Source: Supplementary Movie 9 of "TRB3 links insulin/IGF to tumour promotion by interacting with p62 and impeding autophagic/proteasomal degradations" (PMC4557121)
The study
The authors ask how the stress protein TRB3 and the autophagy receptor p62 relate to insulin/IGF signalling, protein degradation and tumour behaviour, using human cancer cell lines and mice.

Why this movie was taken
It is the test-peptide condition in a set of three: untreated HepG2 cells, cells given a control peptide (Pep2-con), and cells given Pep2-A2 (this movie). Pep2-A2 is a cell-penetrating peptide joined to a short helical segment of p62. The caption gives 12 h of treatment; the related figure legend says 24 h. The human liver cancer cells (HepG2) carry the tandem reporter mRFP-GFP-LC3. Autophagosomes show both red and green (yellow where they overlap); autophagolysosomes show red only. Single panel, live-cell fluorescence imaging, 24 frames. The methods give one image every 5 s, so about 2 min if every image was kept. No clock or scale bar is visible in the frames.

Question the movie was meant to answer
In cells given Pep2-A2, what are the colour, number and movement of the LC3-labelled spots, and do they change during filming?

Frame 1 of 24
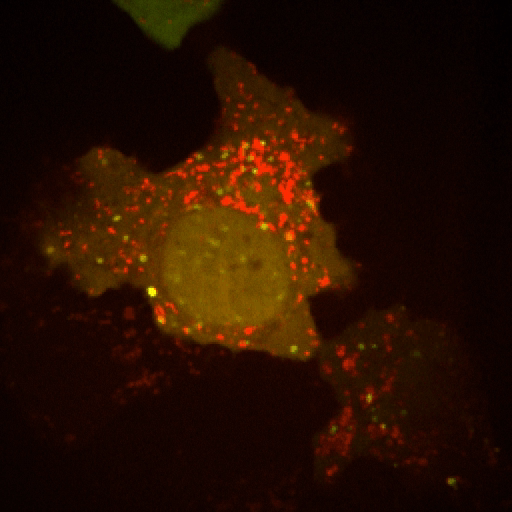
These HepG2 cells carry LC3, which starts as a soluble protein and is attached to lipid on growing autophagosome membranes. p62 normally links ubiquitinated cargo to that LC3. An autophagosome shows both fluorophores. After it fuses with a lysosome, acid quenches GFP while the sturdier mRFP persists, so mRFP-only spots mark autolysosomes. The experiment asks whether Pep2-A2, a piece of p62 probably meant to compete for a p62 partner such as TRB3, leaves this delivery route open.

After hours of peptide, the central cell has already delivered much of its LC3 to acidic compartments: mRFP-only spots far outnumber those retaining GFP. The autolysosomes crowd beside the nucleus, with smaller ones scattered into the cell's extensions, as expected if dynein gathers them near the microtubule-organising centre, which is not labelled here. The remaining dual-labelled spots are probably autophagosomes that have not yet acidified. Unlipidated LC3 still fills the cytosol and nucleus. The neighbours differ: two dimmer cells also hold mostly mRFP-only spots, while one at the edge of the field has mainly diffuse GFP signal and few spots, perhaps reflecting uneven reporter expression.

Fusion and acidification therefore work here, but mRFP lingers in lysosomes, so one frame records past delivery rather than its rate, and the peptide's effect needs the control movies.

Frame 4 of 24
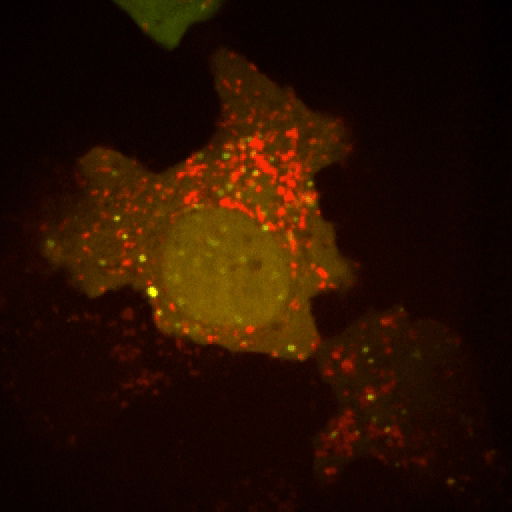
The autolysosomes are being moved around within the central cell while its overall stock of LC3-labelled compartments hardly changes. The nucleus and cell outline stay put, so the mRFP-only spots are moving through the cytoplasm rather than drifting with the cell. Small ones in the extensions change position at every frame, and a group beside the lower flank of the nucleus breaks up by frame 3. The dense juxtanuclear crowd reshuffles but persists. Motor-driven runs along microtubules probably cause this, but at about 5 s per image few spots can be followed or given a direction.

Several dual-labelled spots barely move, including the brightest, at the cell edge; they are perhaps tethered autophagosomes, or LC3 aggregates caught in p62 inclusions. None clearly loses GFP while keeping mRFP. One at the far edge of the dim neighbour fades in both signals, suggesting it left focus rather than acidified. Mobile autolysosomes show that transport remains active under Pep2-A2, not that fusion is faster.

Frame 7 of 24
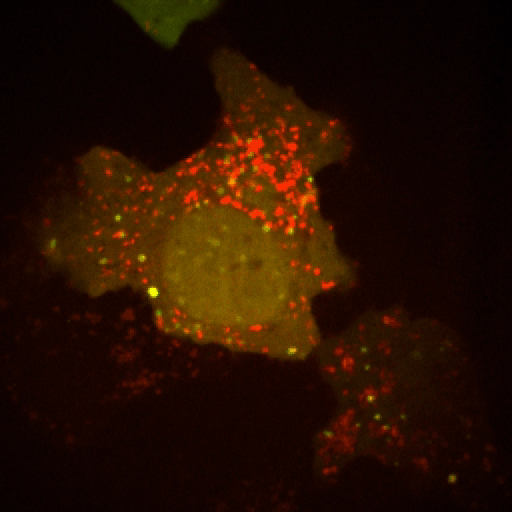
The central cell keeps redistributing its autolysosomes without visibly making or losing many. A string of mostly mRFP-only compartments beside the nucleus persists through frame 5, then breaks up by frame 7, while the nearby juxtanuclear crowd stays dense. At the string's upper end a mixed, mRFP-weighted patch becomes a compact spot with strong GFP by frame 7, slightly nearer the crowd. That is the reverse of acidification, so it was probably an autophagosome overlapped by an autolysosome that then left. The tip of one extension also loses most of its spots. Inward, dynein-driven runs would explain these shifts, but movement out of focus could too, and most paths are not resolved.

Below the bright, stationary LC3 body at the cell edge, mRFP rises and falls at a dual-labelled spot between frames 5 and 7 while its GFP hardly changes, which argues for an autolysosome passing over it rather than acidification. In the dim neighbour, the far-edge spot that faded earlier has brightened in both signals, supporting loss of focus. So transport continues, but no fusion event can be assigned.

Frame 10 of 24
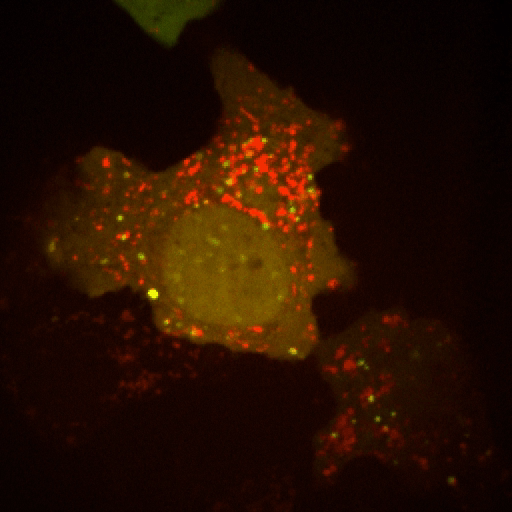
The dual-labelled compartments, probably autophagosomes, now visibly move and meet other compartments, yet none clearly acidifies. Beside the nucleus's upper flank, the GFP-bearing spot that emerged from the broken string travels into the juxtanuclear crowd. It meets a second, nearly stationary dual-labelled spot in one patch at frame 9, then lies beyond it at frame 10 with GFP intact, the clearest directed run so far and the direction expected of dynein. In the dim neighbour, another dual-labelled spot shifts next to a smaller one between frames 9 and 10. These look like encounters or overlap, not completed fusion with a lysosome.

mRFP-only autolysosomes again form an almost continuous row along the nuclear edge. A dual-labelled spot at its end keeps GFP throughout, so closeness to acidic compartments has not led to quenching within these few images. In the upper extension, an mRFP-only compartment looks thread-like by frames 9 and 10. It could be a tubulating autolysosome, a line of small vesicles, or one smeared by fast travel. The total pool remains similar, and the bright edge body stays put.

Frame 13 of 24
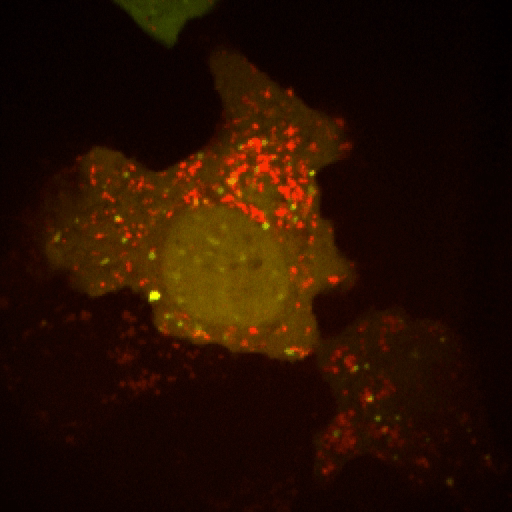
The autolysosomes keep passing the dual-labelled compartments, and most of these contacts come apart with GFP intact. Along the cell's lower edge, one dual-labelled spot blends with mRFP signal in frames 11 and 12, but distinct GFP and mRFP parts reappear by frame 13. In the lateral lobe, an mRFP-only neighbour separates from another dual-labelled spot, while a third moves a short way toward the nucleus and keeps its GFP. The two dual-labelled spots beside the nucleus's upper flank also meet again at frames 11 and 12 and part at frame 13, so autophagosomes can touch repeatedly without staying joined.

The best candidate for acidification lies within the juxtanuclear crowd: a dual-labelled spot becomes more mRFP-weighted from frame 11 and remains mixed at frame 13. But it had a similar balance at frames 6 and 7 and recovered by frame 8, and its GFP dips only slightly, so an overlapping autolysosome now explains it better than quenching.

The thread in the upper extension is gone, with separate mRFP-only spots there instead, so it was not a lasting tubule; fission, rapid travel or loss of focus could each account for this. The overall balance is unchanged.

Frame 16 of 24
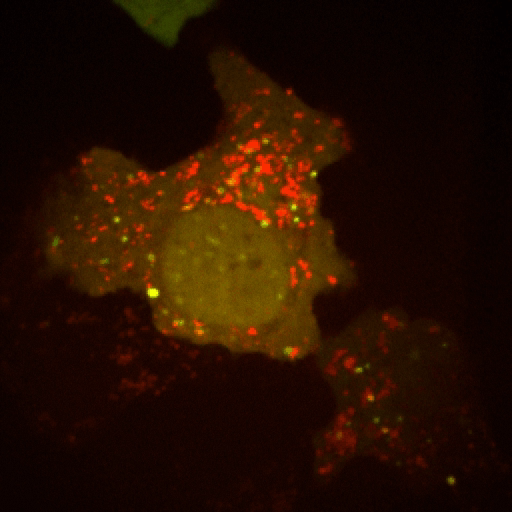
The juxtanuclear acidification candidate has not progressed: it still carries GFP with mRFP at frame 16, so the case for quenching weakens and an autophagosome resting against an autolysosome, or a partly acidified compartment, fits better. Other contacts come apart with GFP intact. Near the top of the crowd, a dual-labelled spot separates from a large mRFP-only compartment by frame 14 and stays separate, and one in the lateral lobe loses its mRFP-only neighbour. The dual-labelled spot at the end of the nuclear-edge row remains unquenched despite prolonged closeness, so proximity alone evidently is not fusion.

Meanwhile, autolysosomes scattered along the nucleus's outer flank gather from frame 14 into a tighter group of elongated mRFP-only patches, probably through microtubule transport and perhaps clustering or fusion with each other. In the dim neighbour, the far-edge spot, faint at frame 13, brightens again through frame 16 in both signals, its GFP more than doubling; a compartment moving in and out of focus would do this, and acidification would not. The pool's overall balance is unchanged.

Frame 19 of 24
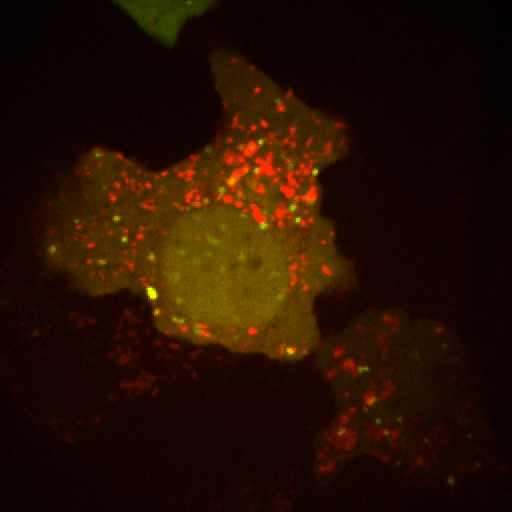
The autolysosomes gathered along the nucleus's outer flank disperse again: their tight, elongated patches at frame 16 give way to smaller mRFP-only spots from frame 17. That group was therefore probably a transient cluster under continuing transport, and the possibility I raised of fusion among them loses support. The row along the nuclear edge also breaks into compact patches, yet the dual-labelled spot at its end still keeps GFP.

Just below the bright edge body, a faint dual-labelled spot apparently shifts slightly outward and becomes more mRFP-weighted at frame 17, but GFP remains evident at frame 19. It could be contacting an autolysosome, acidifying partly or entering better focus. The juxtanuclear mixed patch also remains mixed, so neither shows completed quenching. The edge body itself stays in place but looks elongated from frame 17, perhaps turning or lying against a second compartment. Autolysosomes still dominate, with no clear change in the overall balance.

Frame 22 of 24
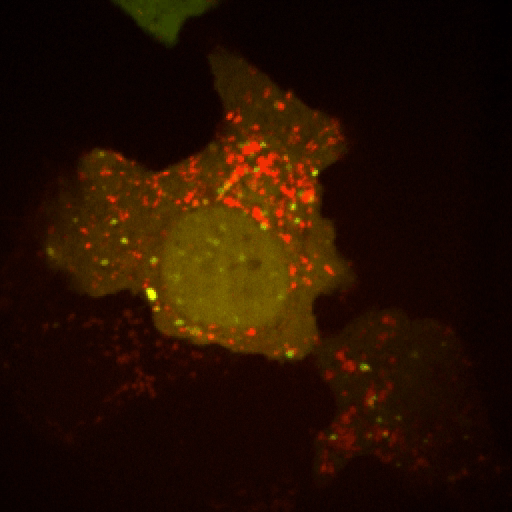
The juxtanuclear mixed patch, my former acidification candidate, draws out into a line: from frame 20 it stretches toward the nucleus and reaches a dual-labelled spot, and it holds that form through frame 22 with GFP still present along its lower part. Several LC3 compartments lined up on a shared microtubule track would probably look like this; a tubulating, partly acidified autolysosome is possible, but quenching is not complete.

Other contacts leave GFP intact. The spot below the bright edge body turns mRFP-weighted at frame 20 with little change in its GFP, then regains its earlier balance at frame 21, favouring a passing autolysosome. The spot at the cell's lower corner still touches an mRFP-rich partner, though their overlap shrinks by frame 22. In the dim neighbour, two adjoining dual-labelled spots become one bright spot whose total GFP is not reduced, by overlap or perhaps autophagosome fusion. That cell's far-edge spot disappears from frame 20 in both signals, as expected if it left focus or the field's edge rather than acidified. Autolysosomes also string out from the crowd along the nucleus's outer flank at frame 21, so transport continues while the pool's balance holds.

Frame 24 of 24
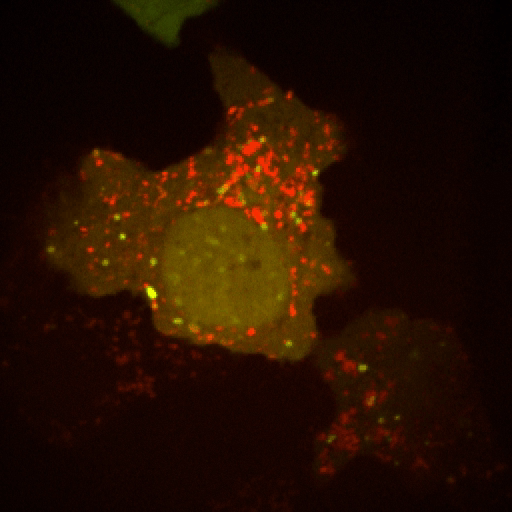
The autolysosomes on the nucleus's outer flank fall into single file: scattered at frame 22, they form a line of small mRFP-only spots by frame 23, with a larger one at its far end, and hold it at frame 24. Forming within one image and following the nuclear edge, the file probably marks transport along a shared microtubule bundle. A similar chain, ending in a GFP-bearing spot, appears in the upper extension at frame 24.

At the cell's lower corner, the long-stationary dual-labelled spot apparently jumps inward at frame 23, leaving its mRFP-rich partner with GFP intact, so even a prolonged contact had not become fusion. The juxtanuclear line persists with GFP near its nuclear end. The spot below the bright edge body is mRFP-weighted again, but it has reversed before. The dim neighbour's combined spot keeps GFP.

So under Pep2-A2, LC3 compartments stay mostly mRFP-only and mobile, with no clear net change in number or colour and no completed acidification seen. That fits a delivery route already open before filming. In the untreated and control-peptide movies most spots keep GFP, which fits the peptide promoting delivery, though each condition is a single field.

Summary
LC3 coats autophagosomes, which show both fluorophores until fusion with lysosomes lets acid quench GFP and leaves mRFP. At frame 1, after hours of Pep2-A2, mRFP-only autolysosomes already dominate the central HepG2 cell, crowded beside the nucleus with smaller ones in its extensions. Over about 115 s, if every 5 s image was kept, the cell reshuffles this stock while its outline and nucleus barely move. Small autolysosomes change position between images. A group on the nucleus's outer flank gathers from about 65 to 75 s (frames 14–16), disperses by 80 s (frame 17), then forms a single file at 110–115 s (frames 23–24), probably along microtubules. Dual-labelled compartments, probably mostly autophagosomes, repeatedly meet autolysosomes and each other, but contacts mostly separate with GFP intact; one runs inward into the juxtanuclear crowd by 45 s (frame 10). The best acidification candidate turns mRFP-weighted from 50 s (frame 11), as it had briefly at 25–30 s (frames 6–7), then draws into a line from 95 s (frame 20) and retains GFP. Completed acidification was not seen, and no clear net change in the pool appeared.

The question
In cells given Pep2-A2, most LC3-labelled spots are mRFP-only throughout. Of roughly 140–160 mRFP spots detected per image outside the central cell's nucleus, about four in five are strongly depleted of GFP relative to diffuse reporter, and about one in ten clearly keeps it. These fractions stay steady; the detected number drifts down by about a tenth, similar to the fading of diffuse mRFP, so bleaching probably explains it. Many mRFP-only spots move within the cytoplasm, while several dual-labelled ones barely move. The movie answers the descriptive question largely, though only partly for movement, because 5 s intervals and focus shifts prevent secure tracking.

The control movies differ: by the same measure, no more than about 15% of spots are strongly GFP-depleted in any image of untreated or control-peptide cells. The authors report elsewhere that TRB3 binding keeps p62 from LC3 and ubiquitinated cargo, and that Pep2-A2 interferes with that binding (PMC4741432). More completed delivery under Pep2-A2 fits that view. Each condition is one field with its own display scaling, and none shows the rate of fusion.

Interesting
First, a dual-labelled spot at the nuclear edge keeps GFP beside acidic compartments from frame 1 to 24. It may be an autophagosome awaiting fusion machinery, or an LC3 aggregate; the brighter edge body raises the same possibility. Persistence is clear, identity uncertain. Longer imaging with a lysosome dye, a lipidation-deficient LC3 and correlative electron microscopy would distinguish these.

Second, the more prominent faint LC3 patches over the nucleus keep nearly the same positions throughout, unlike most autolysosomes. They could be nuclear LC3 bound to a fixed structure, or signal from above or below it. In COS-7 cells nuclear LC3 is largely mobile, with little stable binding (PMC2843706), so a fixed nuclear pool would be unusual. Stability is fairly certain, nuclear location is not. Confocal stacks with DNA and nuclear-envelope markers, plus photobleaching recovery, would test this.

Third, autolysosomes line up briefly along the nuclear edge at frames 23–24. This could reflect transport on a shared microtubule bundle, or a tubule breaking into vesicles. I am moderately confident of the alignment only. Faster imaging with labelled microtubules, nocodazole and dynein inhibition would separate them.

